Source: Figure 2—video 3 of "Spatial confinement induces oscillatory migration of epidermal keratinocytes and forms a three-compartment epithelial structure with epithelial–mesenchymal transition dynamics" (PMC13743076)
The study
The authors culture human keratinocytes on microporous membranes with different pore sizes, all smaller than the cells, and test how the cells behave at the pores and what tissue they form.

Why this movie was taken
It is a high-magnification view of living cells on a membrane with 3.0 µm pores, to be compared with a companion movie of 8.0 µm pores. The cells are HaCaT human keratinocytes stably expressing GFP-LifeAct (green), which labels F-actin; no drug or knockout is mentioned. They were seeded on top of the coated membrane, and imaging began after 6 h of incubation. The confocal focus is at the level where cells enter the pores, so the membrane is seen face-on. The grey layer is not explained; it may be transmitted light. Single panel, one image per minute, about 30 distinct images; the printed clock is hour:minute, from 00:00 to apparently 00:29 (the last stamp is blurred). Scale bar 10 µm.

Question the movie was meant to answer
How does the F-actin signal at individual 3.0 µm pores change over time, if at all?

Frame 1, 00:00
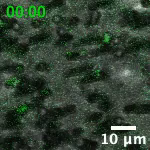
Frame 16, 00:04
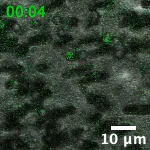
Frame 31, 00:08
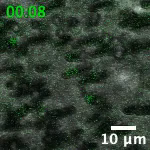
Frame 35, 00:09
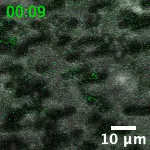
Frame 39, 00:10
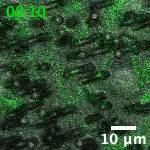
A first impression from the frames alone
F-actin at 3.0 µm pores is pulsatile and reversible, with each pore on its own schedule. Seen: compact, pore-sized LifeAct patches form, condense and vanish within minutes (above centre 00:02–00:08; centre-right refilled 00:17–00:18 and empty by 00:21), and several sites reload. Most pores stay dark. Opposite trends in one plane argue against bleaching or focus as the main cause. Inference: the cells repeatedly probe openings that are too narrow for easy entry, instead of settling in them. The background does not predict this. Retraction, filament turnover in a lodged protrusion and movement in depth remain unseparated.

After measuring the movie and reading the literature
Skin cells' actin comes and goes at pores
At 3-micrometre holes, actin from skin cells appears and disappears within minutes on timings that differ from hole to hole, which is what the source paper reports as its oscillatory movement.

What this movie cannot show comes first. With one optical plane, no membrane label and no fixed or drug-treated movie, withdrawal of a protrusion cannot be told from actin disassembly in one that stays lodged, or from movement in depth.

What is seen is solid. Actin patches appear at 14 sites in this field of keratinocytes on 3.0 µm pores, with 95 detections against none in the inverted images. At 11 of 14 sites the signal later drops below a quarter of its peak; two of the others peak in the last usable image and one falls to 40%. The pore above the centre fills by 00:05 and is empty by 00:09; the centre-right pore empties, refills, peaks at 00:17 and is dark by 00:21. Reloading is narrower than the first reader implied: 4 of 14 sites at most thresholds, 1 of 14 at a strict one. Of 29 dark pore-like spots, 6 had an active site nearby; 3 of the 14 sites are not on dark areas, so not every patch is clearly inside a pore.

The sites do not share a time course, with or without the late frames, where the focus creeps. That argues against bleaching or focus as the main cause. In the longer 3.0 µm movie, 54 of 71 sites fire at least twice, with no sites in the inverted control. Its sites do share a weak common signal, just above chance (0.012, null limit 0.005), so timing is mostly, not wholly, separate. In the 8.0 µm movie neither of two objects empties; this agrees with the paper but is too few to carry it.

The best reading is protrusions entering and withdrawing from pores, at about 70%. That pores are 'too narrow for easy entry' is not tested by this movie.

The finding is the source paper's own. Its title, abstract and Discussion report oscillatory movement at 3.0 µm pores, and its legend describes Fig 2g as every pore against time and Fig 2h as oscillation times at both pore sizes. No figure could be opened, so these are known from legends.

What is left is small. In video 2 the events show no regular rhythm, but the control shows mixed or faster rhythms would be missed. Podosomes probe with 5-8 min periods and coordinated neighbours. A long one-minute z-stack recording with a membrane label would decide.

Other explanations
1. Actin turnover in a protrusion that stays lodged: about 20%. For: LifeAct labels filaments, not membrane. Against: sites fall to background and new ones start from dark, though this does not exclude it.
2. Protrusion moving deeper out of the plane: about 7% as main cause. In the 00:10 focus jump two sites stayed bright (48, 34) and most did not; size and direction of the jump are unknown.
3. Focus drift or bleaching as main cause: about 2%. Against: no shared timing in the main movie, also with the late frames removed; bright new sites late. For: slow focal-plane creep late, tracked by three late sites (r 0.47-0.68; two others exceed 0.45 in size), and the weak common signal in video 2.
4. Noise or compression: about 1%; 95 against 0 in the main movie, 453 against 0 in video 2 at 40 levels.
5. Relay from pore to neighbour: suggestive by eye, but no distance effect (rho -0.04, p 0.72). Video 2 is positive only at 2-4 µm (0.37) and weakly at 4-6 µm (0.07), the first likely one pore or cluster.

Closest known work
Nearest: PMC13743076 (opened): same movie, same claim, per-pore time plot. Left over: a synchrony and periodicity check, from two movies.
PMC10202956 (opened, passages): podosomes probe by periodic protrusion-retraction, 5-8 min in LifeAct-RFP; differs: immune cells, no pores, wave-coordinated neighbours.
PMC12117036 (opened, passages): espin-positive filopodia extend and retract; cells screened through 3 µm pores; no per-pore pulsing in the passages read.
PMC8786978 (not opened, abstract): model of invadopodia protrusion-retraction cycles.
Harunaga 2014 (not opened, not found): cited by the source paper for salivary cells moving in and out of basement-membrane holes.

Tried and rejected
Noise, repeated frames, lateral drift, global focus as main cause. Pore-to-pore relay: no distance effect. Slight anti-correlation in the main movie (one-sided p 0.045; 0.065 without late frames): too weak to claim. Shared rhythm: not seen in video 2, limited power. Main movie too short for periodicity. Video 1 event counts discarded. First 25 of 117 video 2 images dropped, because of three lost-focus images.

